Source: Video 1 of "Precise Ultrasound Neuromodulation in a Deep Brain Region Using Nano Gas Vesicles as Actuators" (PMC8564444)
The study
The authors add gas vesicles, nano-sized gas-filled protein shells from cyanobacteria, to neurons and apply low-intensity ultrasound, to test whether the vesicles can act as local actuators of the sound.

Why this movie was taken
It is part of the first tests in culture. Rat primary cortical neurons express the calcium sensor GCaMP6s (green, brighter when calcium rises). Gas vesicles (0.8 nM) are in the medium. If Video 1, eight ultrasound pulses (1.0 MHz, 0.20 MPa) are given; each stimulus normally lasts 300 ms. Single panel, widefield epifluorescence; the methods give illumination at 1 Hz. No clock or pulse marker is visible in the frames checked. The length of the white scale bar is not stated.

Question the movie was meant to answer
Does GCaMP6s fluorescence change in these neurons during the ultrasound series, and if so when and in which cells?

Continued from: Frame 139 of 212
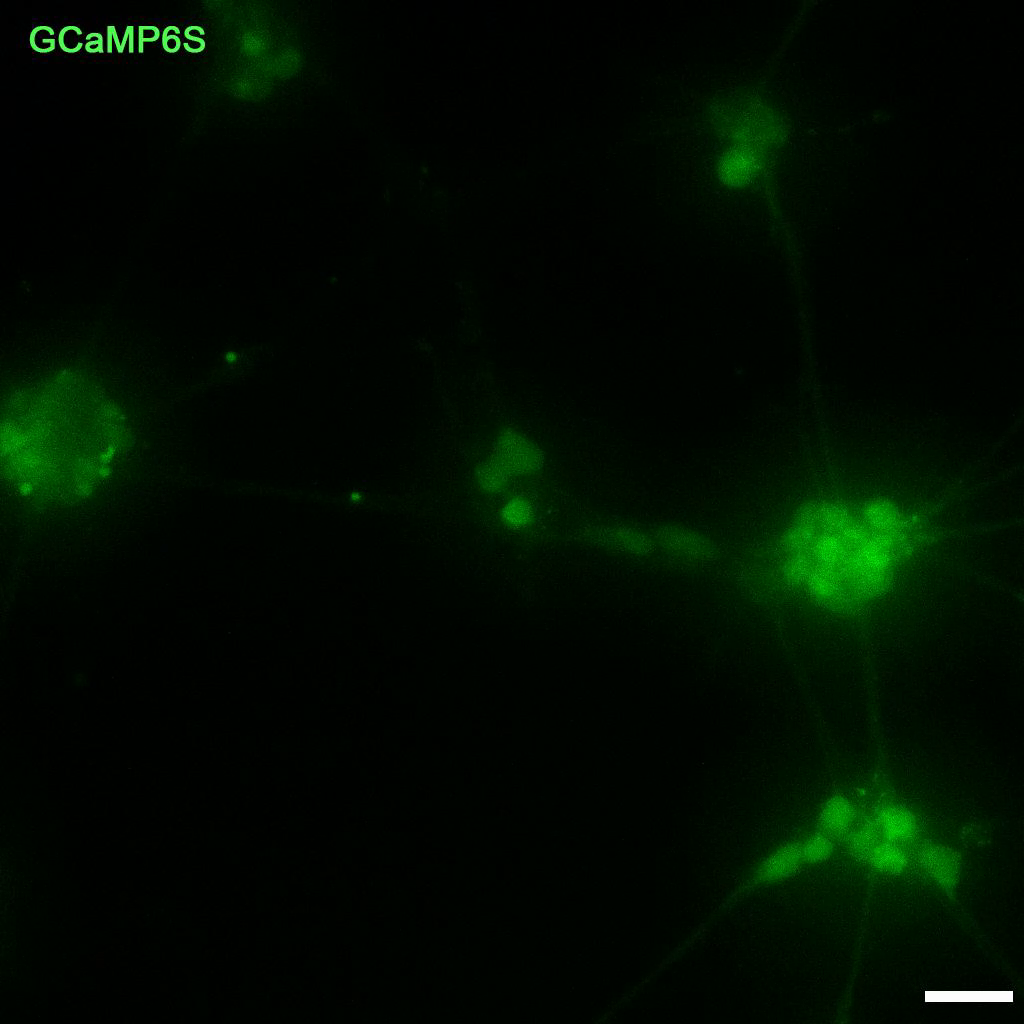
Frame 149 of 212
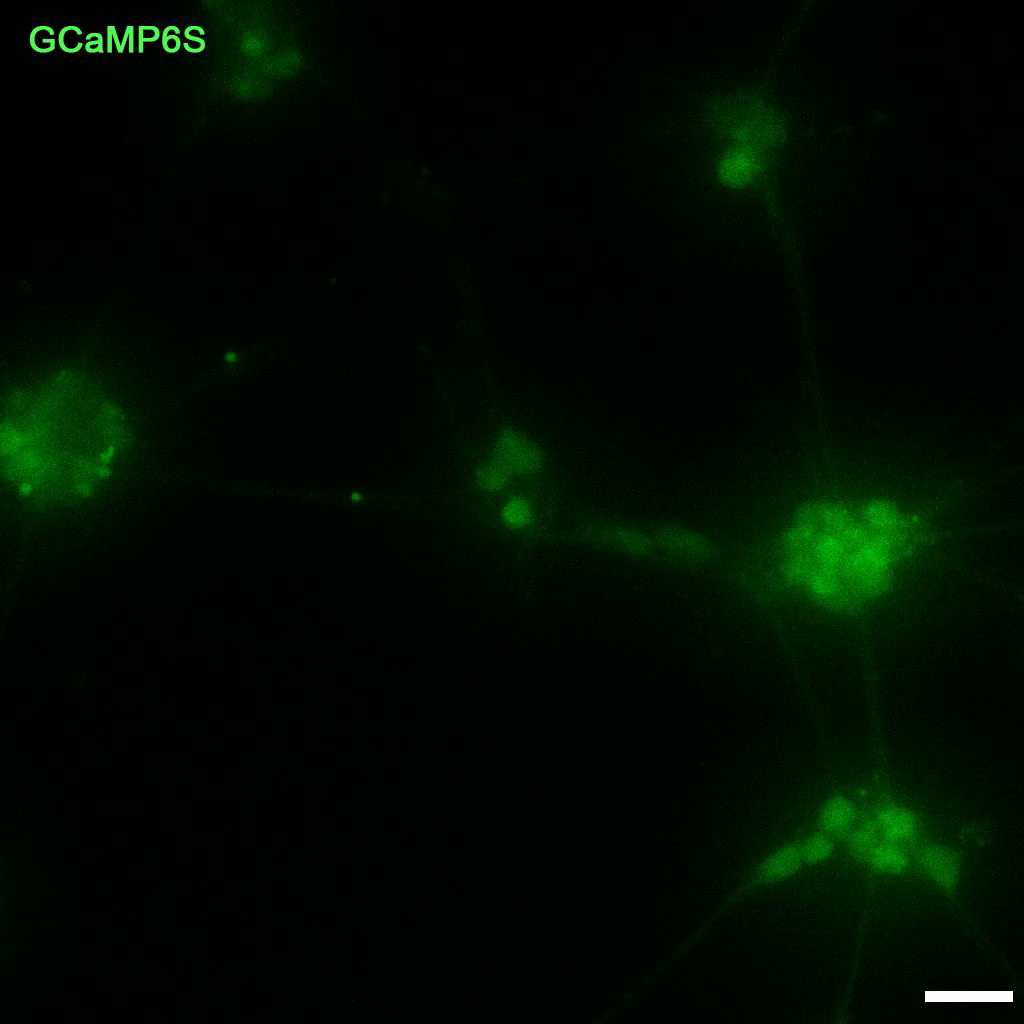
The neurons have now removed as much calcium as the fourth pulse added. Between frames 139 and 149 GCaMP6s falls by about 13 percent in the large right clump, 18 percent in the one below it, and less in the left, upper and central groups, which had already fallen. Every group ends within a few percent of its level just before the pulse.

The stepwise climb seen after the earlier pulses has therefore levelled off, at about 50 percent above the original baseline in the two right-hand clumps and a third above in the left clump. At this repetition rate the cells have probably reached a working balance: a smaller calcium load per pulse, met by removal that is stronger because calcium is higher. This is still not rest, so pumps must be working against residual entry, leak or calcium returning from stores.

No spontaneous rise interrupts the decay. If the 30-frame spacing holds, the fifth pulse arrives at frame 150 on this raised level.

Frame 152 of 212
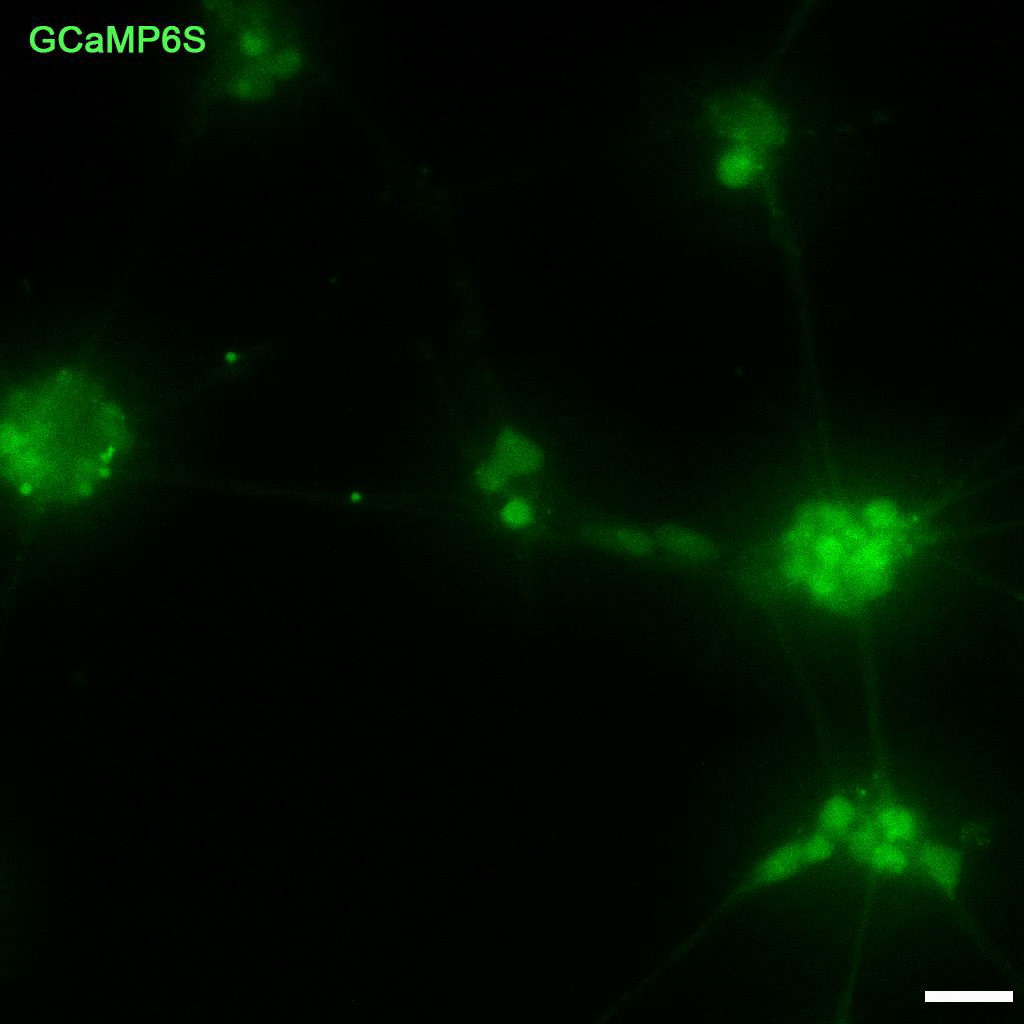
The neurons respond to a fifth pulse, again on the 30-frame schedule. "US ON" appears in frame 150 with GCaMP6s at its pre-pulse level. Every group is up roughly a tenth in frame 151 and about 30 to 35 percent in frame 152: the large right clump 32, the clump below it 29, the left clump 34 and the bridging cells 30. The isolated puncta rise too. In absolute signal the left clump now gains slightly more than the clump below the large one.

This is the smallest proportional response so far, but only slightly smaller than the fourth, so the decline with repetition is flattening. The cells still have room to rise from a raised calcium level.

At 1 MHz the wavelength in water is about 1.5 mm, probably larger than this field judging by soma size, so even sound exposure fits the even response. If vesicles carry the effect, their action must also be fairly even across cells, or spread quickly enough that 1 Hz imaging cannot resolve it.

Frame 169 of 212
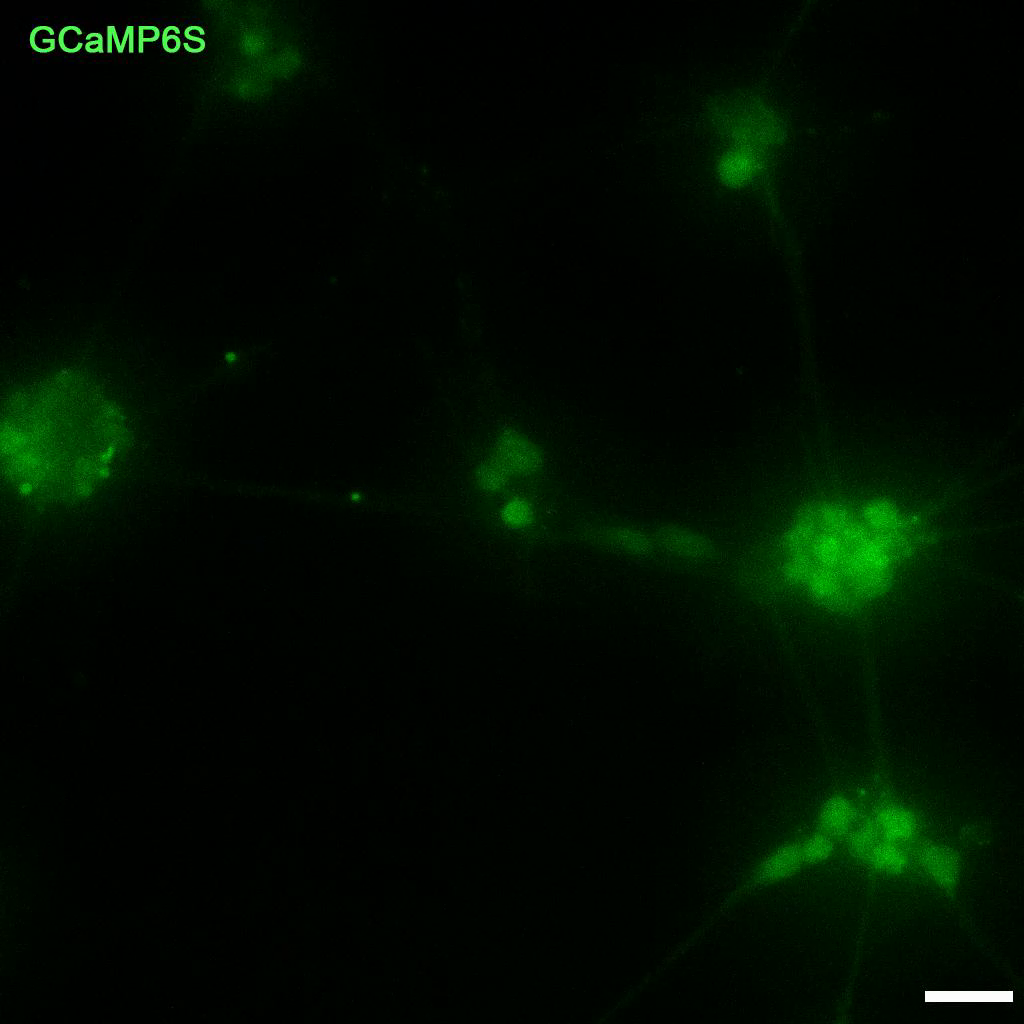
The neurons are clearing the fifth calcium load in the now familiar order. GCaMP6s leaves its plateau in the left and upper-left clumps by about frame 158, in the upper-right, central and bridging cells a few frames later, and in the large right clump and the one below it only after about frame 163. By frame 169 the large clump has lost about two thirds of this pulse's rise, the one below it about six tenths, and the other groups about three quarters or more.

Somata within the large clump fall within about a second of each other, so none is failing to recover or firing separately. Plateaus no longer lengthen; the clump below recovers slightly sooner than after the fourth pulse. Clearance is therefore holding up under repetition.

GCaMP6s binds calcium tightly and can slow clearance as an added buffer, but the same sensor does not explain why the delay changes so smoothly from one side of the field to the other. Uneven vesicle density, medium movement or light path could.

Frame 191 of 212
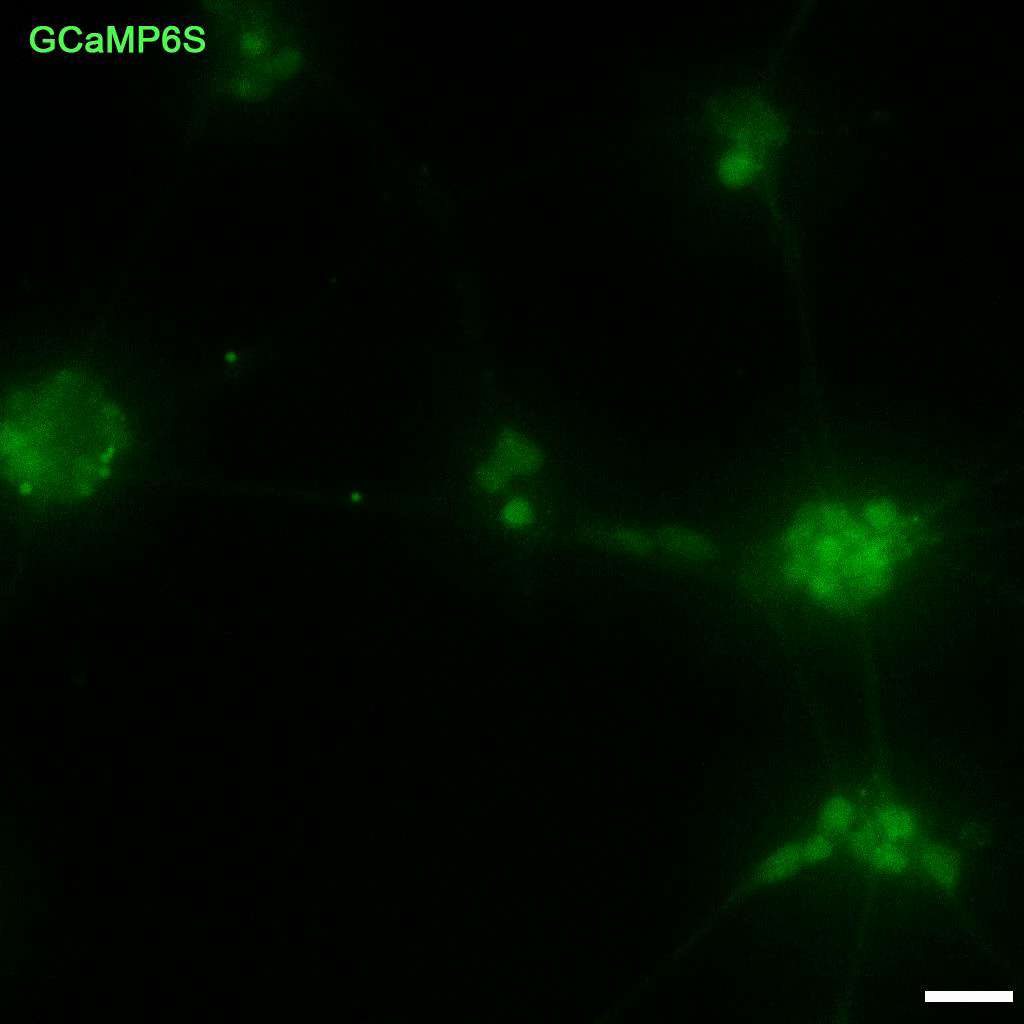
The neurons keep clearing calcium, and this time nothing interrupts the recovery. No "US ON" appears at frame 180, where the 30-frame spacing would have placed it, and GCaMP6s drifts down without any rise through frame 191, about 41 seconds after the fifth pulse.

Given this extra time, the raised floor itself begins to fall. All the clumps are now below their level just before the fifth pulse: by about 10 percent in the clump below the large one, about 6 percent in the large clump, and 2 to 5 percent in the others. The earlier step-up therefore reflected, at least partly, pulses arriving before recovery was complete. Extrusion and store uptake still exceed entry, but the large clump remains about 40 percent above its original baseline.

The missing pulse works as a control within the culture: the rises are not a free-running 30-second network rhythm, because activity did not return when the sound was withheld. It does not test whether vesicles are needed. Five pulses have been marked, not the eight described for this video.

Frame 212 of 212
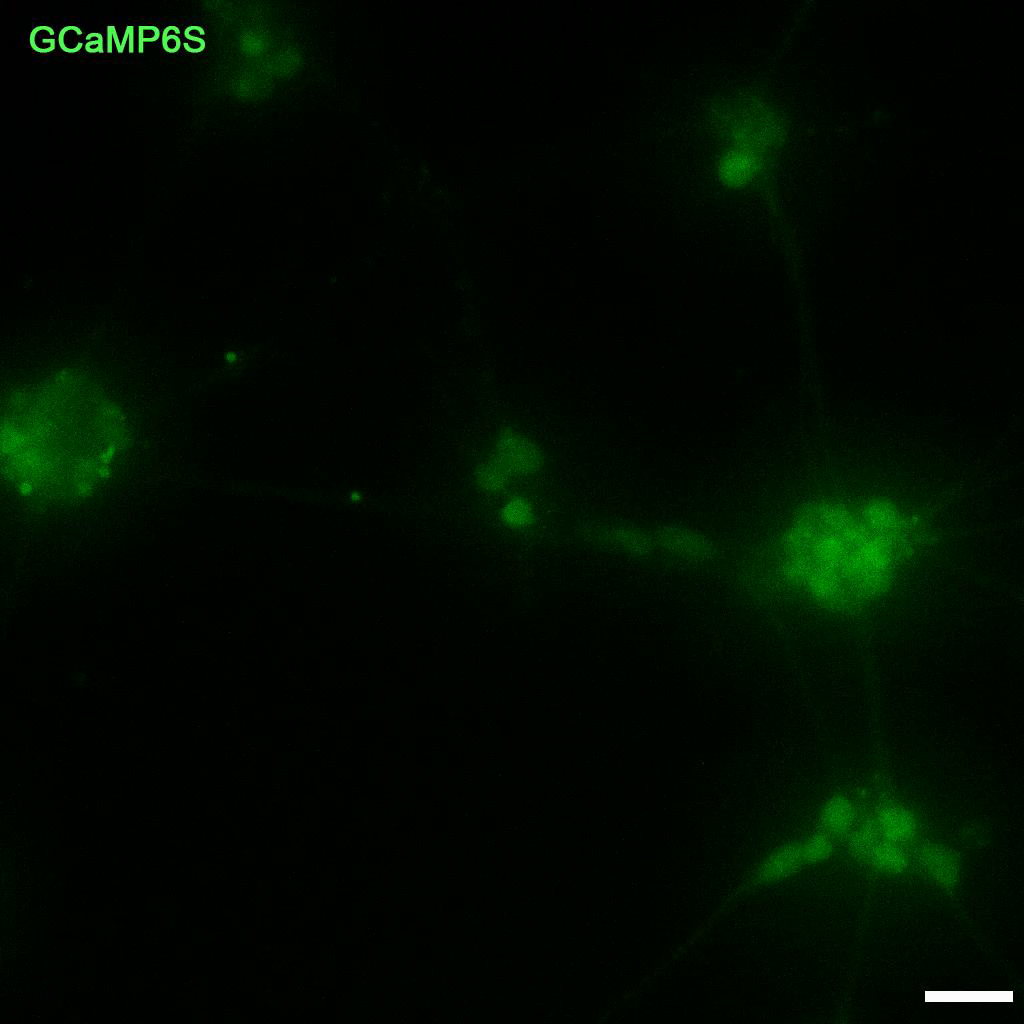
The neurons end the movie close to a steady calcium level, but not at the one they started from. From frame 191 to 212 GCaMP6s slips only about 4 percent, with no pulse marker or rise at frame 210. About 62 seconds after the fifth pulse the large right clump is still 35 percent above its original baseline, the one below it 33 percent, the other groups 25 to 34 percent, and the isolated puncta about 15 percent.

Because the same cells are compared, stacking or sensor level cannot explain this. A small lasting leak, more frequent firing too fast for 1 Hz to resolve, or slow release of calcium stored during the pulses could hold the level up; a change in illumination or sensor brightness cannot be excluded without a calcium-independent reference.

Five marked pulses thus gave five rises, each rapid, shared across the field and largely reversed, and the cells kept their outlines. Whether the vesicles caused them, and through which channels, needs vesicle-free and blocker controls.

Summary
Neurons keep cytosolic calcium low by pumping it out or into stores. GCaMP6s reports when entry or store release outpaces this. These clumped cortical neurons were quiet until the first marked pulse (frame 30, about 30 s at 1 Hz). "US ON" then appeared at frames 60, 90, 120 and 150. Each time GCaMP6s rose in every clump together, about a third of the way in the next frame and nearly fully by the second, with neurites and puncta joining in. The proportional gain was similar everywhere: 65 to 85 percent after the first pulse, about 30 to 35 percent after the fifth. The signal stayed high for six to fourteen seconds, then fell, first in the left and upper-left clumps and last in the clump below the large right one. Each of the first pulses left the floor higher, until it levelled about 50 percent above rest in the two right-hand clumps and a third above in the left one. With no sixth pulse the floor sank, but at frame 212 the clumps were still 25 to 35 percent above the start. Ultrasound probably opened mechanosensitive channels, directly or through the vesicles, and calcium-gated and voltage-gated channels probably amplified the signal.

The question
Yes: GCaMP6s rises after each of the five marked pulses, clearly by frames 32, 62, 92, 122 and 152, and largely reverses. All visible clumps, the bridging cells and the processes respond. The two right-hand clumps look strongest mainly because they start brightest; their proportional advantage is small after the first pulse and gone by the third. Sampling at 1 Hz hides any leading cell. The quiet baseline (frames 1–29) and the long unstimulated tail (frames 152–212) support a link to the pulses. Neither cell movement nor refocusing explains the rises. The movie does not show that vesicles are required, and it marks five pulses, not the eight described for Video 1. In similar cultures, ultrasound alone gave no obvious response while vesicles plus ultrasound did [PMC10937988].

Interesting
1. Somata, neurites and puncta brighten by nearly the same fraction, and the end of the plateau passes smoothly across the field, puncta included. Quite sure of the pattern, unsure of its cause. In the companion Fluo-4 movie neighbouring neurons respond unequally, so this evenness is unusual. Uniform sound, a shared change in the medium, drifting vesicles or a change in the light path could produce it. Neighbouring somata in the lower clump that diverge favour real calcium. A calcium-independent reference dye, labelled vesicles and calcium-free medium would separate these.

2. The resting level climbs over the first pulses while the added response shrinks. Sure of both. Incomplete clearance, a small leak, raised firing or channel inactivation could explain them; sensor saturation is unlikely, since GCaMP6s can brighten about 18-fold in other cells [PMC5138832] and here reaches about 2.4-fold. Longer gaps between pulses and unstimulated dishes would test it.

3. Calcium stays high for many seconds after a 300 ms stimulus, and for longer with repetition up to the fourth pulse. Sure of the duration, unsure of the mechanism. Synaptic blockers barely reduced similar responses elsewhere [PMC10937988], which makes calcium-gated channels such as TRPM4 [PMC8789820] attractive candidates. Tetrodotoxin, TRPM4 block, store depletion and faster imaging would separate these.

